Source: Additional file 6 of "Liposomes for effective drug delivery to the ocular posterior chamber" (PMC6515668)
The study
The authors load two plant compounds, berberine hydrochloride and chrysophanol, into liposomes, with or without a coat of the dendrimer PAMAM G3.0, as a possible treatment for age-related macular degeneration. They test the formulations in cultured cells, rabbits and rats.

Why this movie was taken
It is one of four movies from the test of reactive oxygen species (ROS) in cultured human retinal pigment epithelial cells (ARPE-19). Cells were exposed to 200 µM hydrogen peroxide for 24 h and loaded for 20 min with the ROS probe DCFH-DA (green, brighter when oxidised inside cells). This movie is the group given CBs, a plain suspension of the two drugs without liposomes (stated as 0.0040 µM berberine and 0.0020 µM chrysophanol); the others are an untreated model group and two liposome groups. Single panel, live-cell imaging analyzer. Field 1.70 x 1.27 mm, scale bar 300 µm. Four frames; the interval and the exact timing of drug addition are not clearly stated.

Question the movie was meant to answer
What is the ROS signal in peroxide-exposed cells given the drug suspension, and does it change over the recording?

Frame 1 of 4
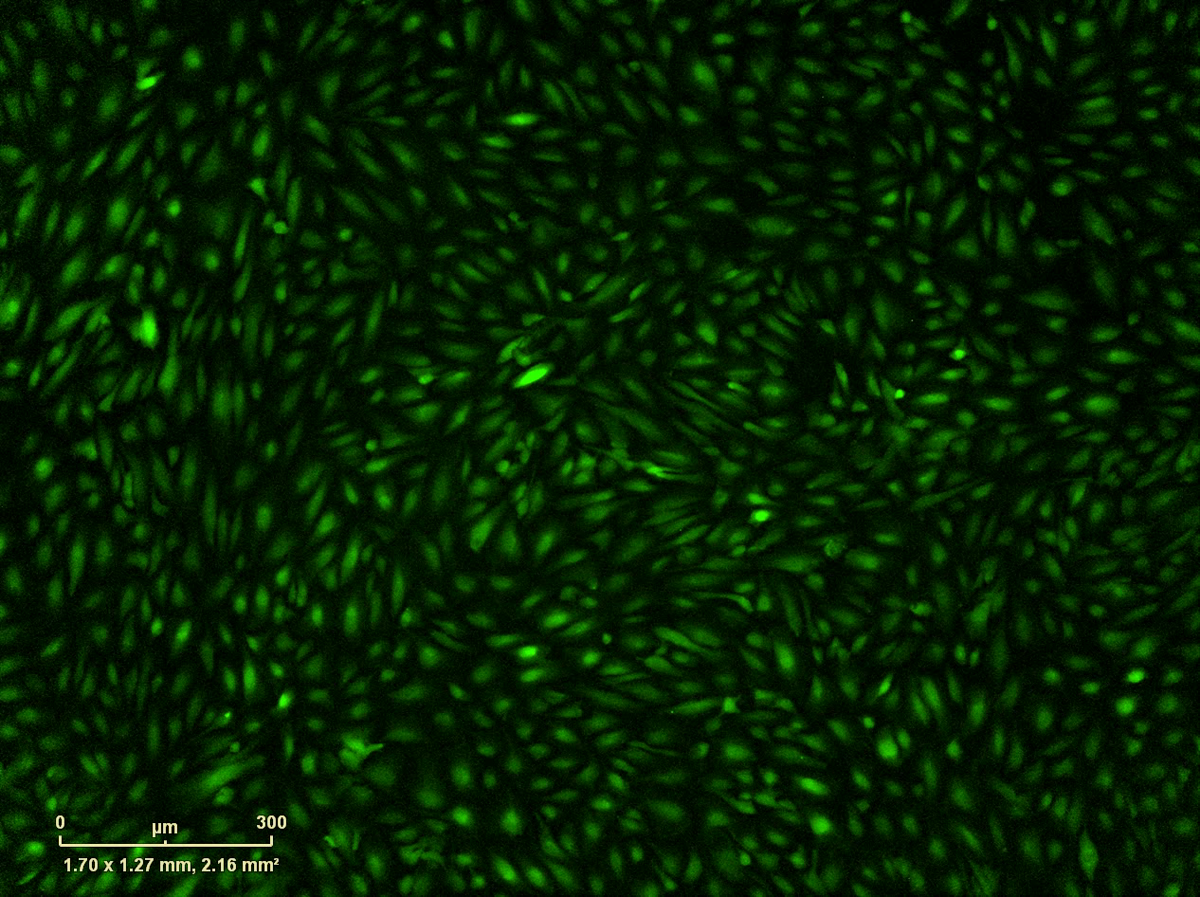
Retinal pigment epithelial cells support photoreceptors and live with heavy oxidative load from light, high oxygen and lipid-rich outer-segment debris; failure of their antioxidant defences is implicated in macular degeneration. Here their cultured counterpart, ARPE-19, is stressed with hydrogen peroxide, which crosses membranes and is normally cleared by catalase, peroxiredoxins and glutathione peroxidase. Cell esterases trap DCFH-DA as DCFH, which oxidants, largely via iron or peroxidase chemistry, convert to fluorescent DCF. The movie asks how strong that signal is with free berberine and chrysophanol, which must enter without a liposome, and whether it changes.

At this point the cells still form a dense, nearly continuous layer of spindle to oval bodies, locally aligned with neighbours, so there is no sign of wholesale detachment. Almost every cell carries a dim to moderate DCF signal, so probe oxidation is widespread, while a scattered minority is far brighter. Those outliers are probably more oxidised, but some are compact and rounded, and a thicker cell or one that took up more probe would also look brighter. The elongated shapes suit non-pigmented, incompletely differentiated ARPE-19 and need not indicate injury. Without an unstressed or untreated reference, this frame cannot show whether the drugs lowered ROS.

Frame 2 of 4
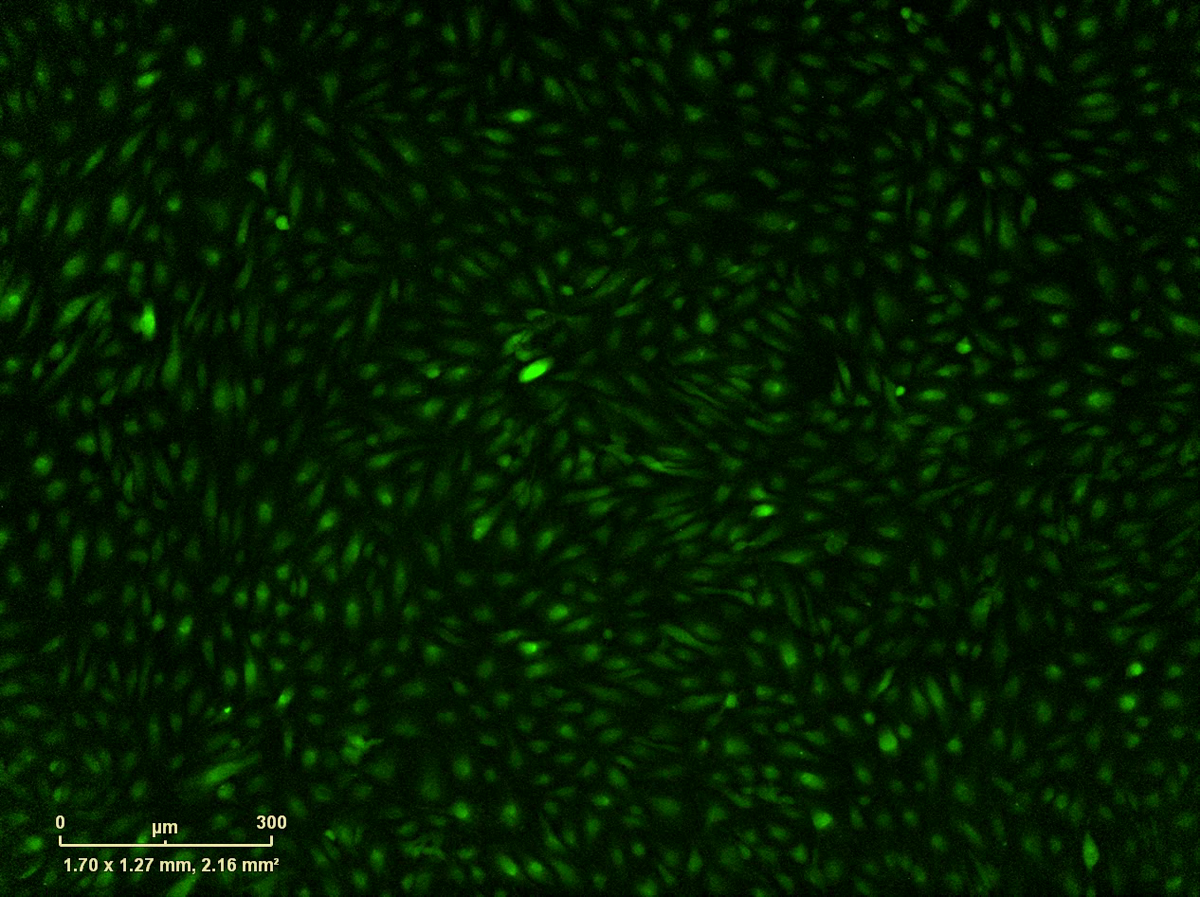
The epithelial cells are losing DCF signal faster than they replace it: the typical cell stands about a third less above its surroundings, and only about one in a hundred gains. The fall is widely shared. An initially bright cell at the upper left dims by roughly the same fraction yet stays about three times brighter than a typical cell. The central spindle cell is saturated in both frames, so its apparent retention cannot be judged.

This is not a direct readout of falling ROS. Oxidation of DCFH to DCF is essentially irreversible, so scavenging would slow further brightening but not erase dye already formed. Hepatocytes lose about half their DCF within 20 min, apparently through exporters such as MRP3 [PMC8147027], and ARPE-19 expresses MRP-family pumps [PMC3260202]; bleaching could also contribute. Already the bare patches brighten slightly, as expected if dye reaches the medium.

Cells keep their places and alignment, so widespread detachment or lysis is not the cause. Their DCF-bearing bodies become slightly smaller and rounder, either because thin ends lose dye first or because cells contract. One compact cell in the upper left, already small and bright, becomes a little rounder and brighter, perhaps from stress or division.

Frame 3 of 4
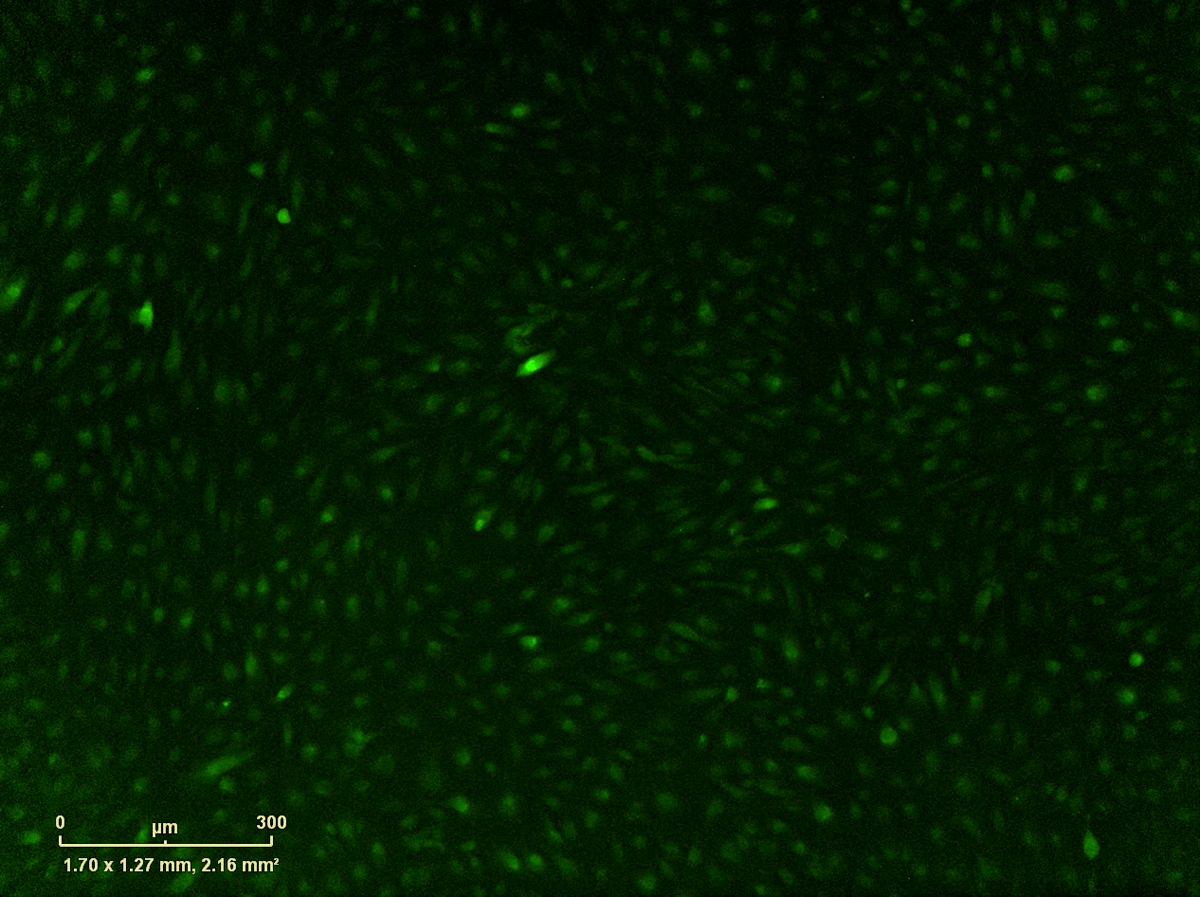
The epithelial cells keep losing DCF: the typical cell now keeps little more than a third of its first-frame contrast, and many barely stand out. They hold their positions and alignment, which again argues against mass detachment or lysis, but the DCF-bearing bodies shrink and round further, with spindle ends fading and a short central patch remaining. Thin ends, with much membrane for little volume, would empty first by efflux, whereas even bleaching would dim the whole body alike; actual contraction is the alternative.

The signal between cells keeps rising, most clearly toward the lower left and also in bare patches. Dye leaking or being exported into the medium would do this, while bleaching alone would not; leftover probe oxidising in the medium or a display change could mimic it, so efflux is only modestly favoured.

Most cells have lost a similar fraction, as a shared process would produce, but a few depart from it. The rounded upper-left cell, never saturated, remains about as bright as at the start, so it probably exports less dye, is still oxidising probe, or has thickened. The central spindle cell is still bright, but its saturated core has shrunk, so it too has lost some dye. The rounded cell shows no visible division, leaving stress or mitotic rounding unresolved. Nothing here isolates a drug effect.

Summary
ARPE-19 cells under hydrogen peroxide balance oxidant entry against catalase, peroxiredoxins and glutathione peroxidase. Their esterases trap the probe as DCFH, and oxidants convert it to DCF, so each cell's signal reflects probe loading and accumulated oxidation minus dye loss.

In frame 1 nearly every cell in the dense, locally aligned layer carried DCF, and a scattered minority was much brighter. The typical cell lost about a third of its contrast by frame 2 and nearly two thirds by frame 3. Cells kept their places and neighbours, so mass detachment or lysis does not explain the fading, but their DCF-bearing bodies became smaller and rounder. Because DCFH oxidation is essentially irreversible, loss of DCF by efflux, leakage or bleaching probably outpaced new oxidation. Signal between cells and in bare patches rose from frame 2 on, which modestly favours efflux. Frame 4 repeats frame 3, so the movie holds three time points, and with no stated interval no rate can be given.

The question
The movie answers this partly. Peroxide-exposed cells given free berberine and chrysophanol show widespread, mostly dim to moderate DCF signal in frame 1, and it falls clearly through frame 3. The fall does not show that intracellular ROS fell, since scavenging would not erase existing dye. Nor is it specific to the drugs: in the companion movies the untreated model cells and both liposome groups also fade while the space between cells brightens. Against the model, this group starts at about two thirds of the typical cell signal and keeps a smaller share of it (about 36% against 62% by frame 3). That direction fits less oxidation in the drug group, but there is one field per group, display settings and drug timing are unstated, and different dye loading or loss would do the same. At the stated nanomolar doses, one-for-one scavenging of 200 µM peroxide is implausible; in another human RPE line, protection was reported with 1 to 3 µM berberine given before peroxide [PMC6032421], at least 250 times more.

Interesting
1. Most cells lose a similar fraction of DCF, but a few do not. The central spindle cell looks retentive, yet it is saturated in frames 1 and 2, so its loss is hidden. The round upper-left cell is the clear exception: it is unsaturated and ends about as bright as it began. Lower efflux, continuing oxidation or thickening could explain it. Single-cell traces with an MRP inhibitor, varied illumination and a ratiometric peroxide sensor such as HyPer7 would help.

2. That upper-left cell is already compact and bright in frame 1, about 18 µm across, becomes slightly rounder and brighter by frame 2, and does not visibly divide. It may be in mitotic arrest, stressed or dying. A DNA dye with annexin V and phospho-histone H3 staining would separate these.

3. DCF-bearing bodies shorten and round as they fade, here and in the untreated model group, while cell positions and alignment persist. Dye may leave thin spindle ends first, or the cells may contract under peroxide or imaging stress. The change is measurable, its cause uncertain, and junctions or barrier are not shown. A membrane or actin label that does not leak, with ZO-1 staining and transepithelial resistance, would test this.

